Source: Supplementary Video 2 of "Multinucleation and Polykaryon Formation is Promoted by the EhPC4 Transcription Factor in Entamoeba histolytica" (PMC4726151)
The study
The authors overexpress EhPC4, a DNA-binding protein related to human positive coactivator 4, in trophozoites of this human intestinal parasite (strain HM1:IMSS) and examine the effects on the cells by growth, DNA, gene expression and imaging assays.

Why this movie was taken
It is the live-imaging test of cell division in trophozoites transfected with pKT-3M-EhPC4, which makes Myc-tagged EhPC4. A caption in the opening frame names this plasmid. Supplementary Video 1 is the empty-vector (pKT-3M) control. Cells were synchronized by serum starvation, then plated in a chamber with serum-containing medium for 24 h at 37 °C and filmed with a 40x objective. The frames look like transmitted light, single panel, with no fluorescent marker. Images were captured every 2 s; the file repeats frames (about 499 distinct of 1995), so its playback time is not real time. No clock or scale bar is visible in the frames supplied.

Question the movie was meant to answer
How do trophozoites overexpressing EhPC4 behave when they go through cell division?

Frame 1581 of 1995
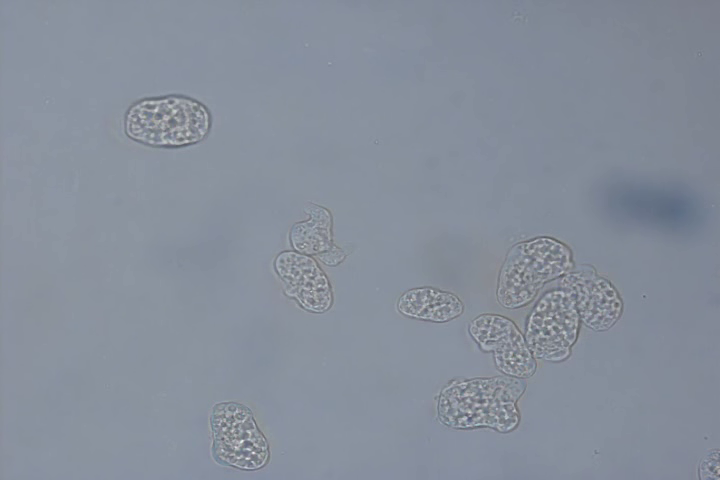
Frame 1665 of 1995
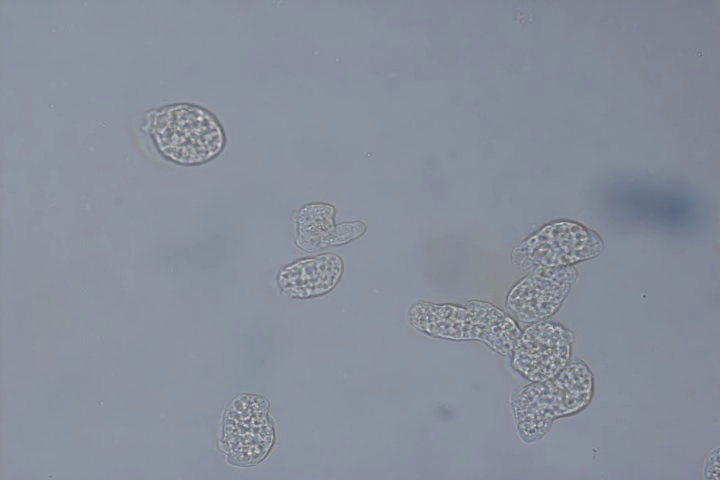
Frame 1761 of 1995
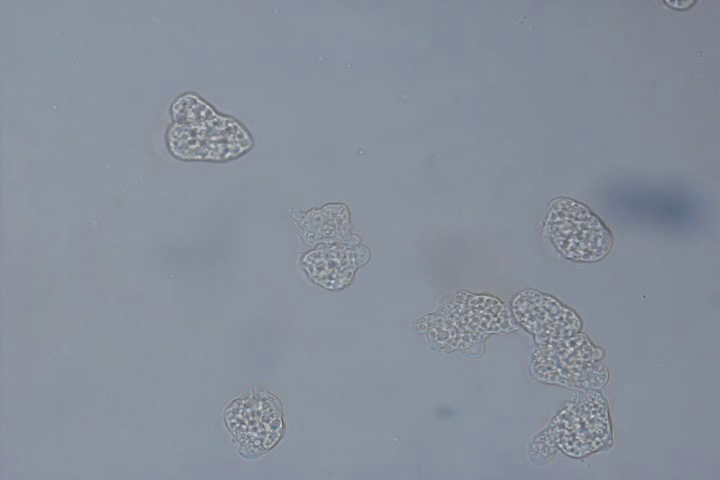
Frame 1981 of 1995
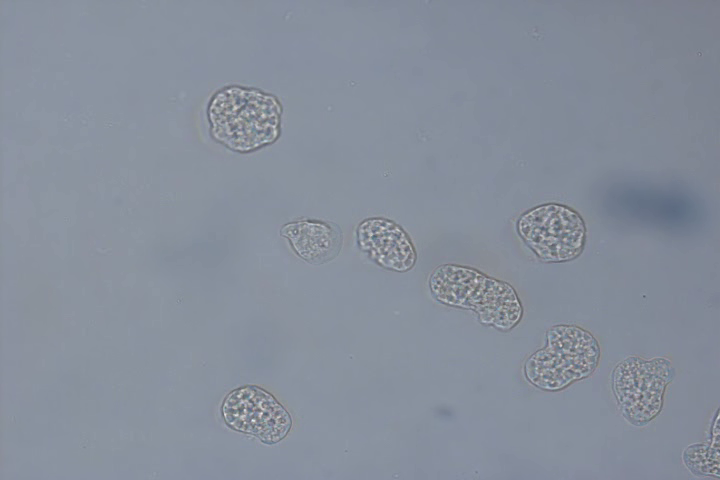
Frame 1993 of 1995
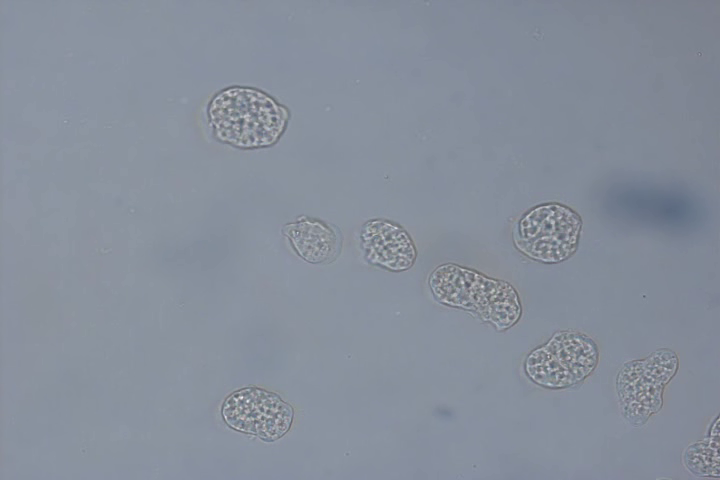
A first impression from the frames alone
Two cells with no visible link for over three minutes rejoin and behave as one amoeba. At 1594 the smaller cell lies clear of the larger. At 1651 their facing ends meet at a narrow link, and by 1665 granular endoplasm looks continuous through one long body. The body stays single to 1993, through a ragged form, a V and a cylinder. Re-fusion by bridge contraction is known in aborted E. histolytica divisions. Merging after so long without a visible link is less expected. Either a very thin bridge persisted, or separated cells can fuse. Nuclei and flow are not visible, and EhPC4 as the cause is untested.

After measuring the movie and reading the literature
Parted sister amoebae touch again and merge
In two movies, dividing amoebae lose the thread between them, stay apart for two to three minutes, then touch and appear to become one cell, although the paper says no cells fused and its figures draw a bridge across the gap.

The first reader saw two cells without a visible link rejoin and act as one amoeba. That holds in the pixels, and a second, clearer case is in the paper's Video 3.

No label shows cytoplasm mixing, so fusion is inferred from shape. The count is small: of three pairs that parted, two rejoined, one overexpressing EhPC4 and one EhNUDC; the vector pair did not.

In Video 2 the thread between A and B scores near 0.8 while present, against 0.15 in background. It vanishes at 825, a bridge returns by 921, and it is lost again at 981. For the next ~131 s, 0 of 67 images show a thread, and one at a third to a half of the earlier contrast should have been seen. After that the test weakens: other cells crowd in, and over the last 5-10 px the score rises, through cell edges, B's tip or a thread. Near 1621 B's tip touches A; a granular neck follows and one body by 1665, 89% of the summed area. At first it lacks the dark line of ordinary contacts; later the waist is indecisive. A third cell that touched A during the gap did not fuse.

In Video 3 the bridge snaps between 862 and 865, leaving a recoiling stub on each cell. The halves roam separately. At 1315, ~150 s later, the small one pushes a lobe against its partner. A bright contact line lasts ~10 s and is gone by 1351-1363, leaving one ragged cell with granules throughout and 98% of the summed area. The small cell's earlier contact with another neighbour kept its line and parted. The weak point is identity: the small cell was followed by eye through a crowd.

The source paper uses both pairs as examples of failed division and states that no fusion was observed. Fig. 3G matches Video 2 near 937, 1237, 1537 and 1837; Fig. 4I matches Video 3 at 616, 916, 1216 and 1516. In the 100 and 200 panels of both, drawn lines join cells that the movies show with clear background between them. The original images should be checked before more is made of this.

Merging after contraction of an unbroken bridge is known in E. histolytica (PMC2659751), and fusion of separate cells in encysting E. invadens (PMC6079502). Rejoining after parting I did not find in print. I put it at about 80% that at least one pair truly re-fused. Whether sisters are favoured, or either gene matters, is untested. A photobleached cytoplasmic marker and more parted pairs per line, vector included, would decide.

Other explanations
1. Unseen tether pulled the cells together (Video 2 about 30%, Video 3 about 5%). For: halves fuse after contraction of an unbroken bridge (PMC2659751); Video 2 scores rise above 0.25 at the last 5-10 px; figures draw a bridge. Against: snapped bridge with two stubs in Video 3; 0 of 67 images in Video 2.
2. Adhesion only (about 8%). For: late waist in Video 2 is indecisive; 94-124 s of follow-up. Against: contact line lost in Video 3, and no waist there.
3. Wrong identity (about 7%). A-B and the Video 3 small cell were followed by eye through crowds; automatic tracking failed in both. In Video 3 this would make it fusion with a non-sister, still fusion.
4. Overlap or engulfment (under 3%): merged areas are 89% and 98% of the sums.

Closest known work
PMC2659751 (opened): E. histolytica, 8 of 40 divisions failed; long thin bridge not severed, contracted, halves fused. Same: sister halves merge. Differs: no parting.
PMC6079502 (opened): separate E. invadens giant cells fuse on contact during encystation; no fusion seen in E. histolytica time-lapse. Same: fast fusion at contact. Differs: species, stage, not sisters.
PMC10543420 (opened): review; puts E. histolytica multinucleation down to failed cytokinesis, leaves fusion open for EhPC4.
PMC4726151 (source, opened): same cells, read as an unbroken bridge.
Left as new: rejoining after the bridge has visibly parted, in E. histolytica trophozoites. Older papers outside the open collection were not searchable.

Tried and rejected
My first draft said Video 3 halves do not rejoin; that was wrong, because the crop left out the larger partner (corrected by). My first draft also gave ~200 s of clean gap in Video 2; only ~131 s is well tested. Optical flow was too noisy. Automatic tracking lost B after 1117 (B stood alone in only 17 images) and failed before 1309 in Video 3, so gap lengths and thread scores from a check are not used. Synthetic thread at 1537 unusable. Mean junction darkness overlapped with cell interiors, and one interior control gave -10.7, like a contact, because its path strayed along the edge. All junction end points were hand-picked. Drift and splice rejected.

